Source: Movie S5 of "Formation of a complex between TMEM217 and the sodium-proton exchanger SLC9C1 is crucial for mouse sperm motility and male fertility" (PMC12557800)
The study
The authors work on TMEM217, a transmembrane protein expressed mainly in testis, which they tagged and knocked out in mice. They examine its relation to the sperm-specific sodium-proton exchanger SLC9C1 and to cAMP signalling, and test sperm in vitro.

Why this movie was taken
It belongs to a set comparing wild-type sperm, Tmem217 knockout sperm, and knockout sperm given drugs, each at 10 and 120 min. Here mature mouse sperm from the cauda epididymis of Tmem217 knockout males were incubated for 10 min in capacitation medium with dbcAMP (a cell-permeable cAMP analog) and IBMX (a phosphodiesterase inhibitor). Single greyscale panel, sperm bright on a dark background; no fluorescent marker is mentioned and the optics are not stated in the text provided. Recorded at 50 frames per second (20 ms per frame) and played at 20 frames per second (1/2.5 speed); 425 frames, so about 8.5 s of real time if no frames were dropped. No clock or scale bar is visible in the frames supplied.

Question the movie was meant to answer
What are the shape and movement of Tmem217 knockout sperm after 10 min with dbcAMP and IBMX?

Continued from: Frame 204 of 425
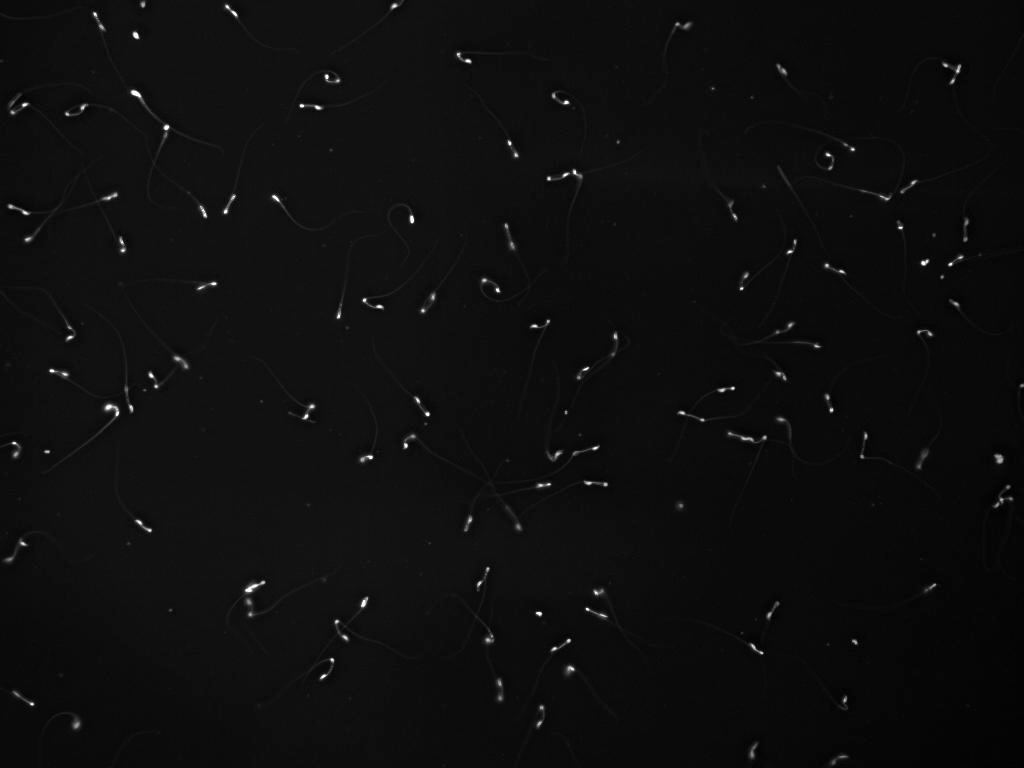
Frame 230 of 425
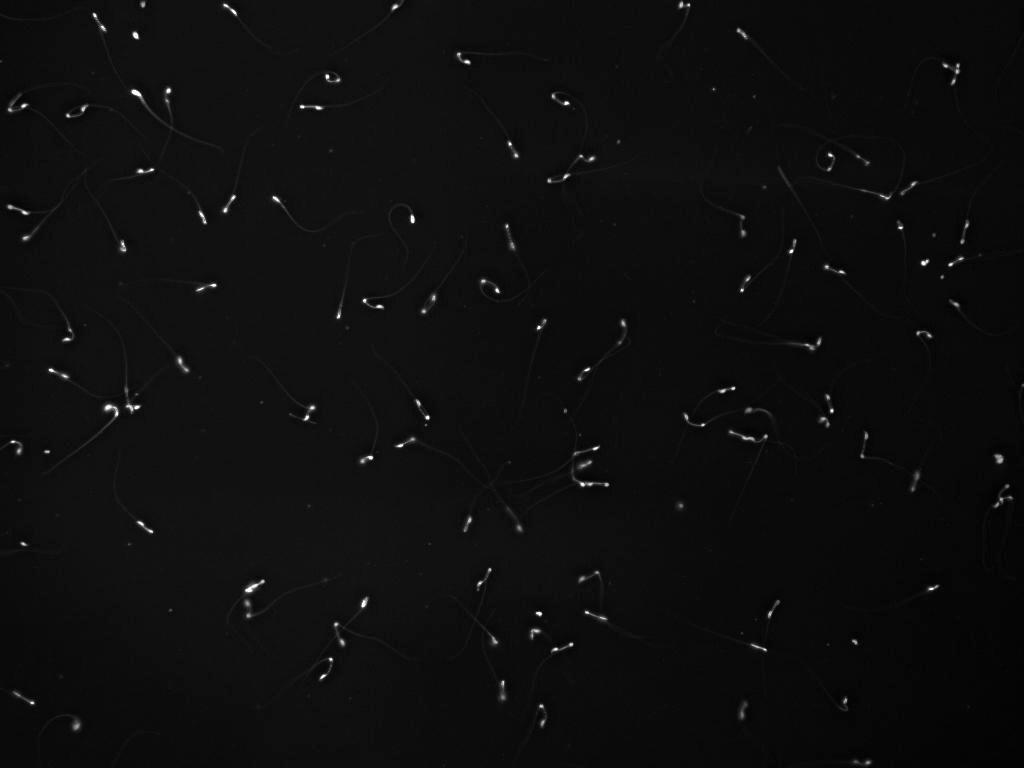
Roughly a dozen of the knockout sperm in view now travel clearly, the fastest by about half their visible length in 0.5 s, so their tails deliver thrust over several beats. One enters a cluster of stationary sperm at a nearly constant pace while its front goes from a rod to a hook, a compact spot and a hook again, as expected of a persistent fold leading a rolling cell. Another passes a straight, still neighbour in much the same way. The stationary cells hold their positions, which fits adhesion to the glass or swimmers passing at a different depth.

Other active cells gain little. One opens its folded front, then by the end folds it to the opposite side, with only a small advance. Such deep front bends resemble hyperactivated beating, which in other mouse sperm studies depends on CatSper calcium entry. Calcium is not reported here, and a weak hinge could look similar.

Most loops and kinks persist at about 4.6 s, so the divide between active and inactive cells remains.

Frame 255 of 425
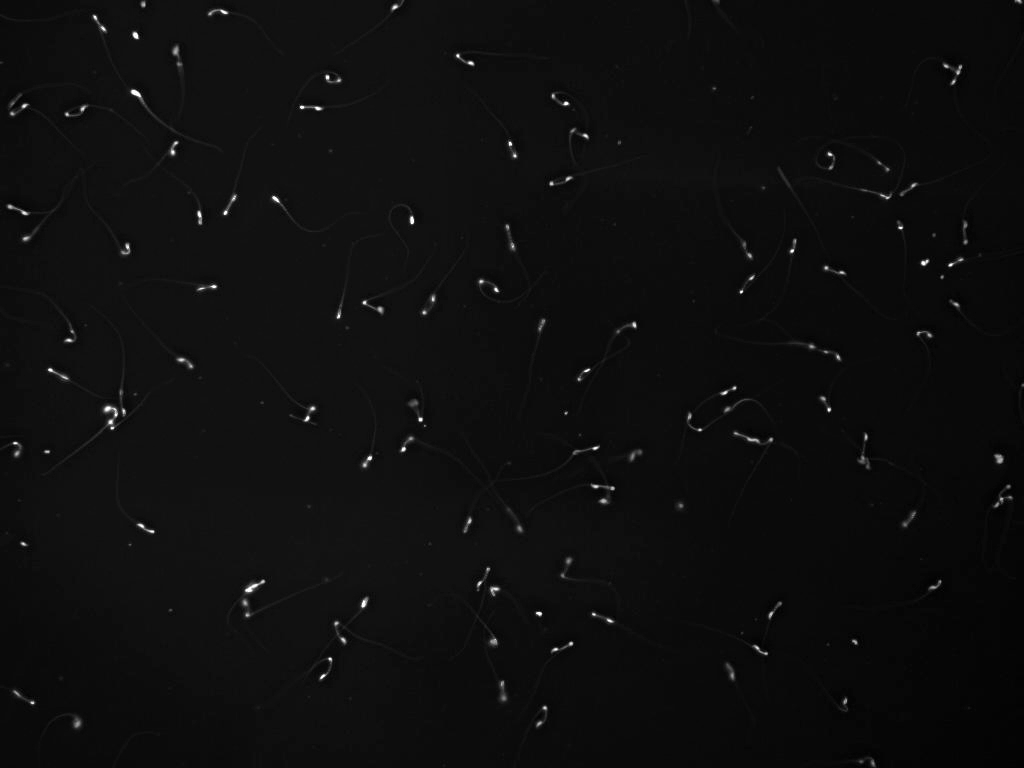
The active knockout sperm keep converting beats into travel, and some beats are clearly lopsided. One cell arches the region behind its head, straightens, then arches again toward the same side, repeating roughly every 0.25 s while gaining only about a fifth of its visible length. Unequal dynein activity on the two sides of the axoneme could cause this, though rolling complicates any reading of sidedness.

Another cell holds its front in a hairpin for about 0.16 s, opens it by 0.26 s and finishes extended after a modest advance, adding to the evidence that some folds are reversible.

Several cells swim steadily by about 40–50% of their length. One leaves a small group while staying out of focus, and its sharp neighbours do not shift. It is therefore probably at another depth, which favours that explanation for this crossing without excluding adhesion.

Most loops and kinks persist at about 5.1 s, so cells still respond unevenly.

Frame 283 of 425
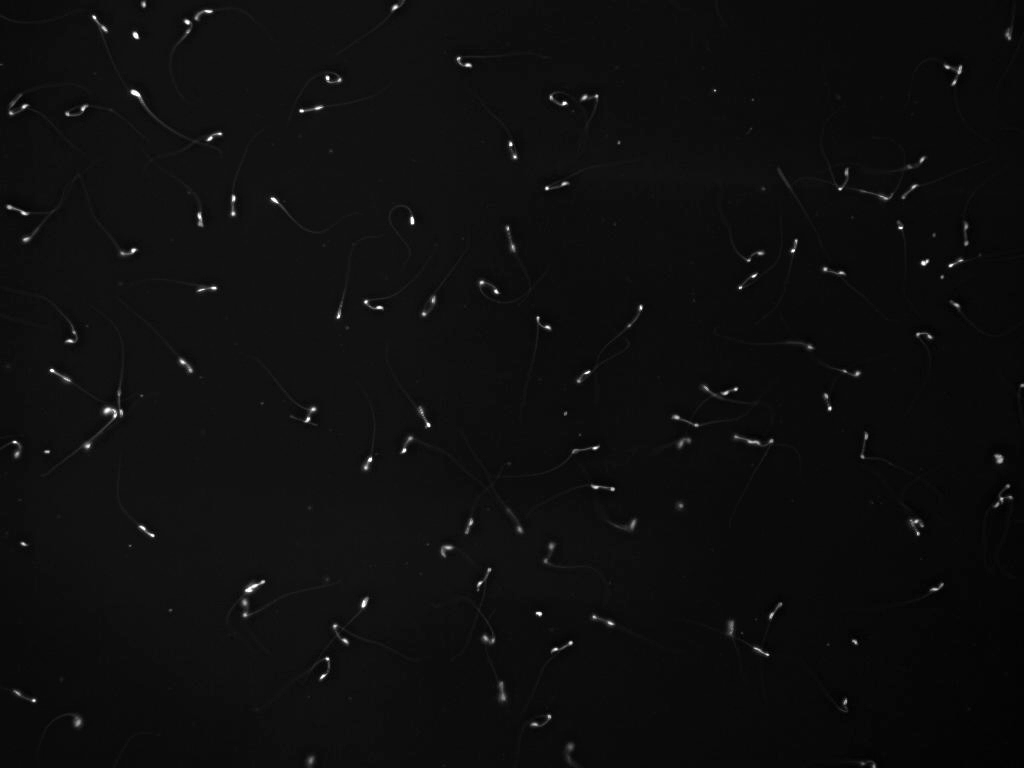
The active knockout sperm are switching between folded and extended fronts, and some hold each state for a while. One extended cell folds about 0.2–0.3 s in and stays folded, while another unfolds within 0.2 s and stays extended; neither gains much ground. A third holds a loop for about 0.3 s, then opens it, adding to the evidence that some loops are pauses. Delayed dynein switching could hold these states, although rolling can hide a fold.

Another cell bends one way, reverses by about 0.2 s and regains its starting shape after 0.56 s, a slow cycle of roughly two per second with little advance. By contrast, one swimmer passes a stationary neighbour and gains about half its length while its front stays hooked or compact, so thrust again probably comes from the tail behind.

Most neighbours keep their bends at about 5.7 s, so the mix of fast, slow and inactive cells persists.

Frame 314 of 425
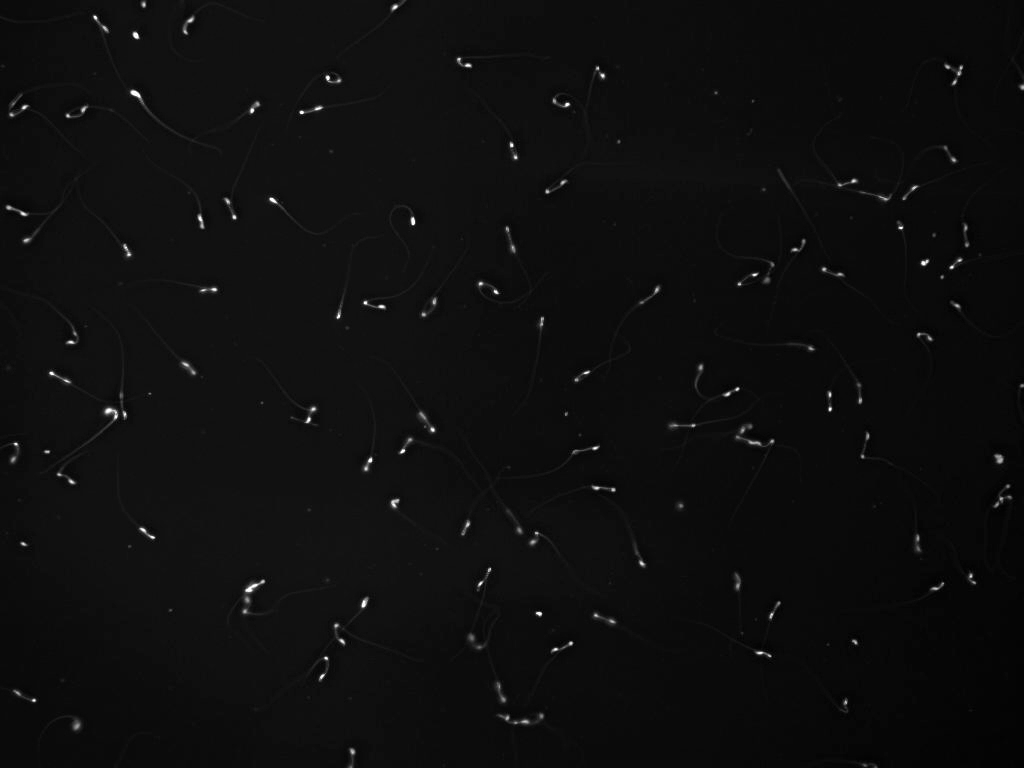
The active knockout sperm show that beat rate alone does not set travel: similar front bending moves one cell forward and leaves another in place. Late in this 0.6 s, both alternate between hooked and extended fronts about every 0.2 s. One advances by roughly a third of its visible length, while the other swings its front about a nearly stationary bend. That bend may be stuck to the glass, or the tail behind it may be sending too weak a wave to push; in either case the front still has dynein activity.

A third cell hooks to one side, then the other, and repeats in about 0.3–0.4 s while creeping forward. A fourth swings its front through a wide arc at roughly two cycles per second with little advance.

By contrast, one swimmer gains at least half its length while mostly hooked, and another reaches a kinked neighbour that stays put. Most other kinks and loops persist at about 6.3 s, so response to the drugs remains uneven.

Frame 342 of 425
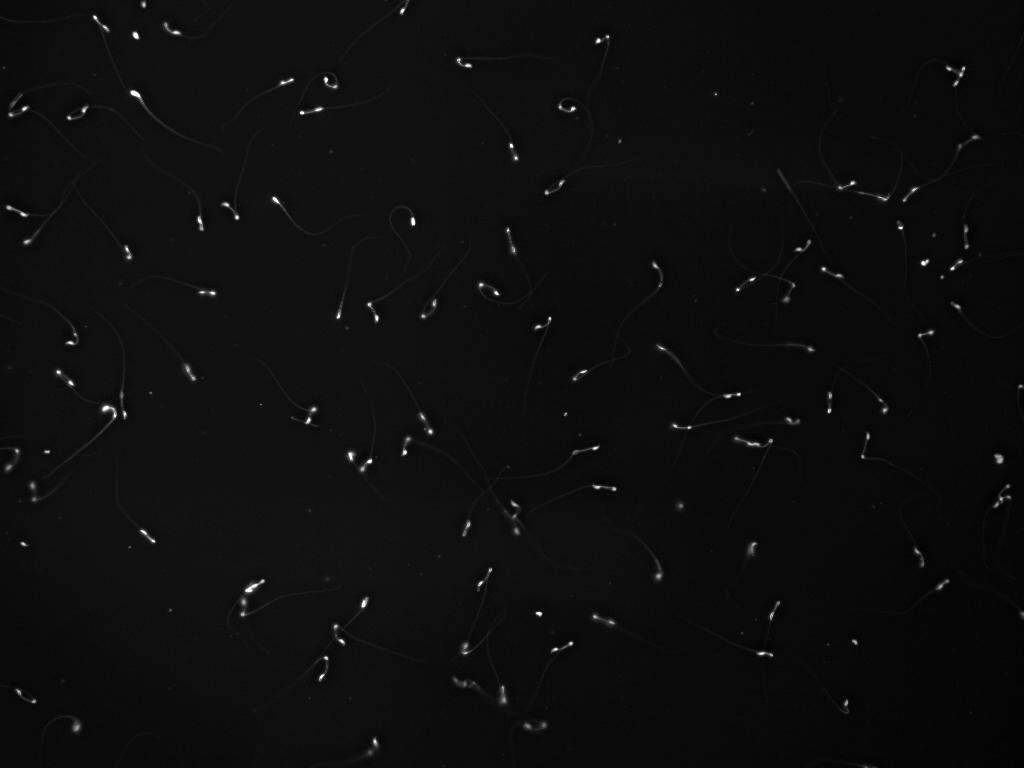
The active knockout sperm can hold a slow rhythm from beat to beat, which suggests regular dynein switching rather than random jerks. The cell with a wide swing at about two cycles per second keeps that pace: its front straightens, arches to one side, then hooks to the other and straightens again in about 0.46 s. Its front shifts forward only slightly per cycle. Limited ATP or weak PKA activation could slow the switching, but nothing here measures either.

Another cell folds its extended front within about 0.1 s and stays folded for the remaining 0.46 s, with little net travel. Some hooks can therefore form quickly and then be held, by stalled switching or a weak hinge, though a roll could expose a fold already present.

Two swimmers, their fronts alternately hooked and compact or extended, advance by roughly half their visible length and reach or pass cells that stay put. Most other bends persist at about 6.8 s.

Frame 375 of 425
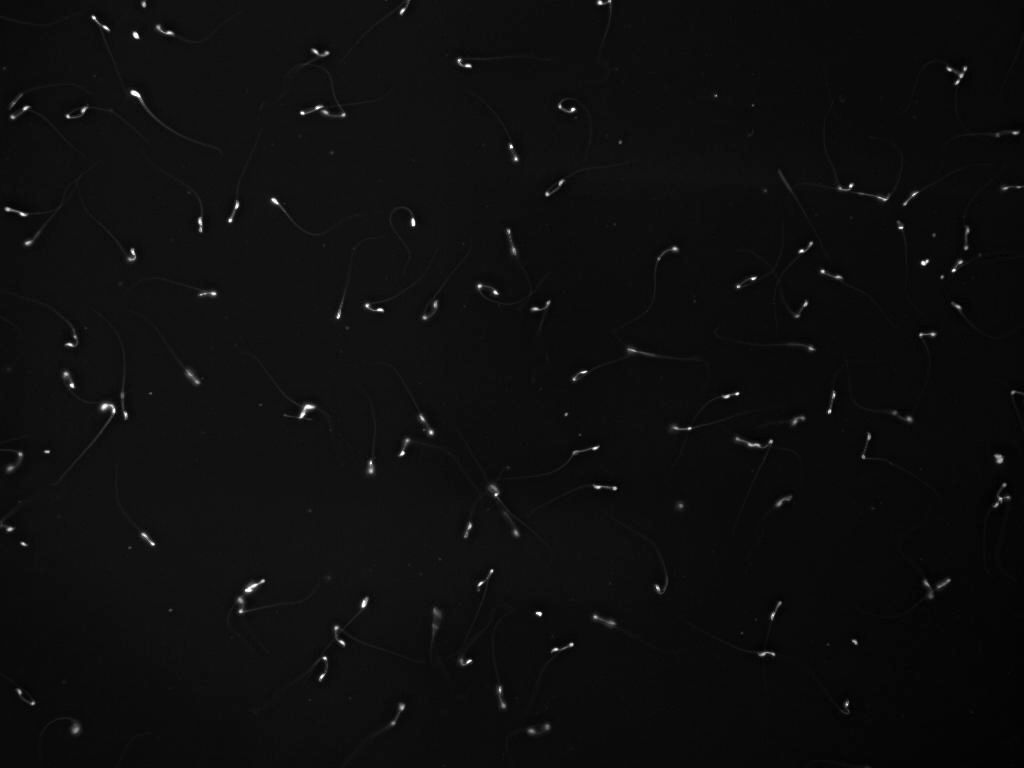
The slow rhythm in one active knockout sperm is holding, so its axoneme is probably switching dynein activity regularly. The cell with the wide swing arches its front, extends, bends it the other way and extends again in about 0.44 s, then starts the next arch. This nearly matches its last cycle, though coarse sampling could hide faster beats. It gains only about a quarter of its visible length, so a regular beat is not necessarily an efficient one.

Two other cells open folded fronts within about 0.2 s and stay extended for the remaining 0.4 s or so. A third extends, rehooks within about 0.1 s and stays hooked for roughly 0.3 s. Either state can therefore be held, by paused switching or a lax hinge, although rolling could hide a fold.

One swimmer covers about half its length while changing bend and overlaps a stationary cell without visibly shifting it. Most other kinks and loops persist at about 7.5 s.

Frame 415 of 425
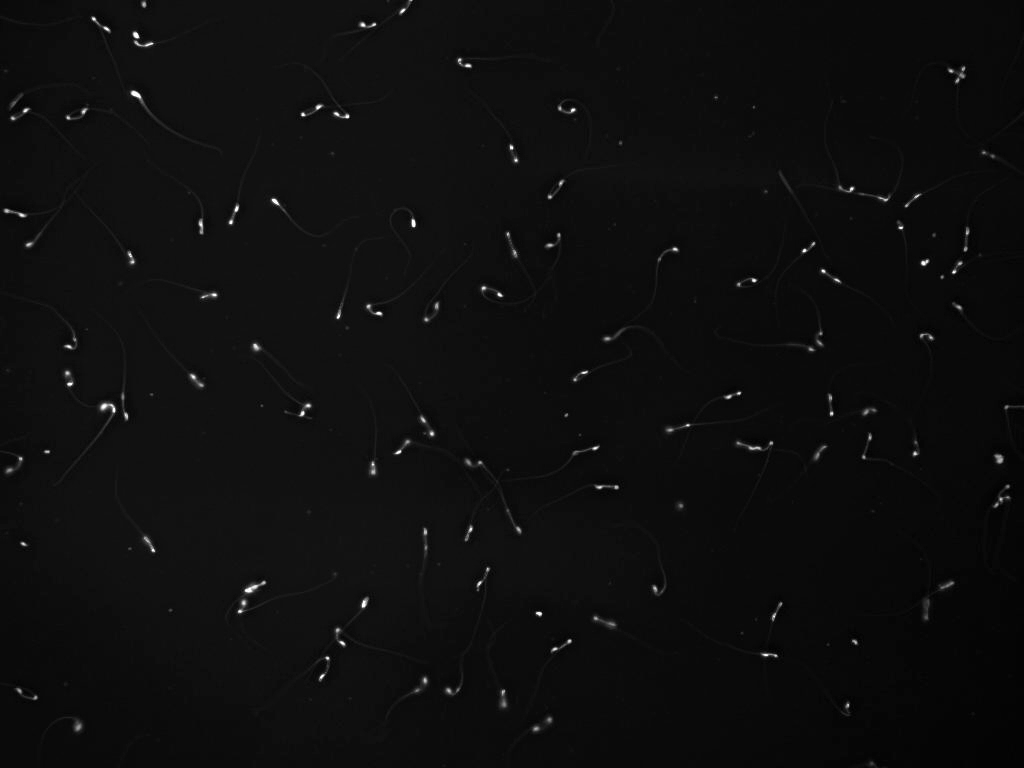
The active knockout sperm keep their motors cycling to the end, and the best swimmers hold their pace. Over this 0.8 s, one lower swimmer hooks its extended front roughly every 0.2 s while the curve of its tail alternates sides, completing a full cycle in about 0.35 s, and it advances by about 70% of its visible length. This matches earlier speeds and suggests that ATP and dynein activity are sustained. Another swimmer leaves a stationary cell without shifting it; its front stays folded and alternates between a hook and a compact end-on spot, as a rolling hairpin would.

A third alternates between a hook and a compact spot while its tail takes a sinuous shape and it creeps forward. This fits a bend passing down the principal piece, although a passively dragged tail remains possible. The wide-swinging cell repeats its arch after about 0.4 s, again with little gain.

Most other kinks and loops persist at about 8.3 s. dbcAMP and IBMX at 10 min therefore coexist with a motile minority and many bent, weakly active cells. Whether the drugs rescued that minority cannot be judged without untreated knockout sperm.

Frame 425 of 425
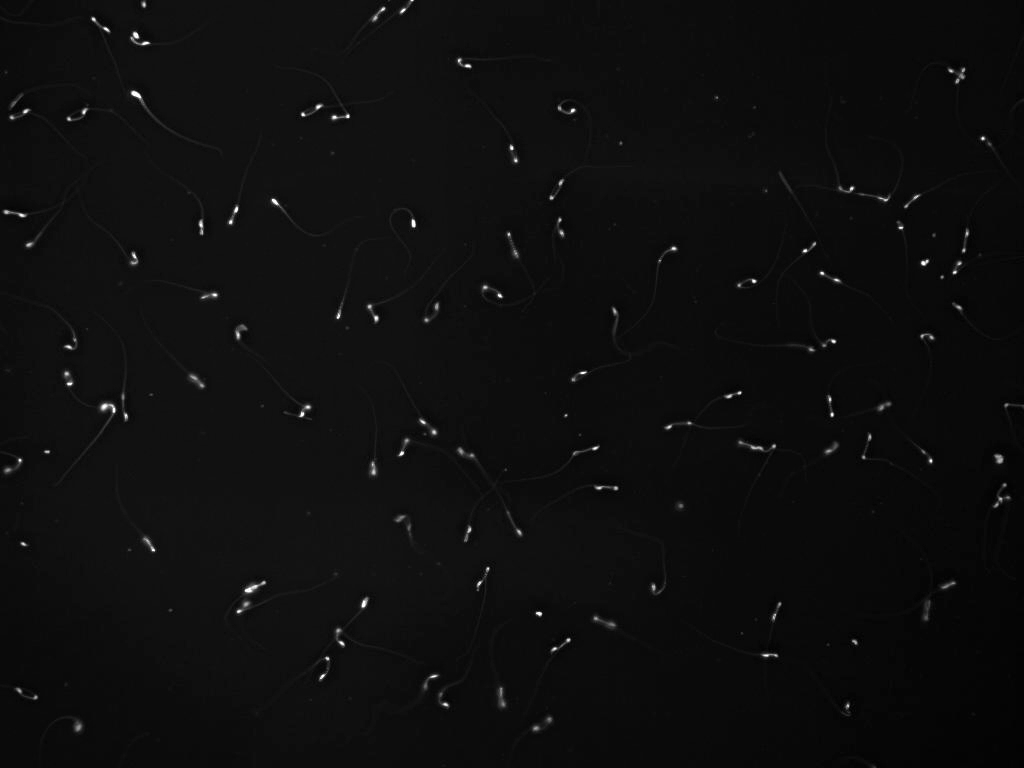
The active knockout sperm finish with motors still cycling, and one shows that a slow cycle can contain fast movements. This extended cell hooks its front within 0.04 s, becomes an L shape held for roughly 0.06 s, then reverses its curvature in the final 0.04 s. A quick change followed by a pause fits delayed dynein switching better than uniformly slow sliding, although rolling could contribute. Its tail curves too, so bending reaches beyond the front.

Another cell extends from an arch in about 0.1 s, then bends its front through roughly a right angle in the next 0.1 s, with little travel. By contrast, a swimmer leaving a stationary cell advances by about a fifth of its visible length while its front stays mostly hooked.

Most bends persist at about 8.5 s. After 10 min in the drugs, this population therefore contains working motors alongside widespread angulation and weak or absent beating; a drug effect still requires the untreated comparison.

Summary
Dynein motors slide axonemal microtubules to bend the sperm tail. In normal sperm, bicarbonate-driven cAMP activates PKA and speeds beating; dbcAMP and IBMX enter below the cAMP-making step. At the start, many knockout cells had hooked, hairpin or looped fronts. From the first half second onward, about 10–20 of some 90 cells in view travelled, others flexed in place, and more than half hardly moved. The best swimmers covered about one cell length per second and kept this up to 8.5 s.

Two kinds of motion look alike. Some cells truly beat: the head and midpiece swing to either side about two to five times per second, and curves appear along the tail behind. Others, including the fastest swimmers, keep the front folded back and roll, so the hook shows on one side, edge-on, then on the other, about one to seven times per second, with the fold leading instead of the head.

Many cells kept their bends throughout. Some crept forward by tens of per cent of their length in 8.5 s, beyond the slight drift they shared with neighbours; a few folded, stationary cells twitched and settled again, and others did not move at all, probably because they were stuck to the glass.

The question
After 10 min with dbcAMP and IBMX, knockout sperm are a mixed population. Front angulation is widespread: hooks, hairpins and loops appear in frame 1 and many persist at 204 and 425. A motile minority travels (frames 204–230 and 375–415), while other cells flex in place, creep or stay still.

The paper's companion movies give this context. Untreated knockout sperm are almost motionless at 10 and 120 min: about 1% of the bright front signal leaves its place within 0.2 s, against about 13% here, about 70% in treated knockout sperm at 120 min and about 90% in wild type at 10 min. The drugs are therefore accompanied by a partial gain of movement at 10 min that is much larger by 120 min, which is what is expected if the missing step lies at or above cAMP. In mice without sAC, sperm are immotile and a cAMP analogue with IBMX restores motility by 30 min [PMC11855772]; cAMP analogues also restore motility in SLC9C1-null sperm [PMC10942401]. Each condition is one field here, so this is not a measured rescue rate. Sharply bent fronts also occur in the untreated knockout movie, so the drugs are not their only cause; whether TMEM217 loss causes them is not settled, and beating wild-type sperm bend their fronts deeply too, though transiently. Speed in micrometres lacks a scale.

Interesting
1. *A fixed fold at the end of the midpiece.* In several cells the bend lies where the bright front meets the tail and survives repeated rolls. In Slc22a14-null mice similar hairpins form at the midpiece–principal piece junction, partly from osmotic swelling and with a disorganised annulus [PMC5095606]. The persistence is clear; the cause here is a guess. Other cells swing a straight front about the same point, so that junction may be weak. Test with osmolality changes, detergent removal of the membrane and electron microscopy of the annulus.

2. *The fastest swimmers lead with a fold.* Five of the fastest tracked cells kept a compact front, never opening to the length of an extended one, so the principal piece probably propels them. Fairly sure; three-dimensional tail tracking with head and midpiece markers would settle it. If the head trails, such cells might swim well yet fail to enter the egg coat, which could be tested by fertilization with and without the zona.

3. *Unequal responses in one bath.* Fast swimmers, slow creepers, twitching cells and still cells coexist at 10 min, while most move at 120 min in the companion movie. Slow drug entry or slow PKA-dependent phosphorylation could explain the lag; ATP, tail damage or adhesion could add to the spread. Test by following single cells from drug addition with cAMP or ATP sensors on non-stick surfaces.

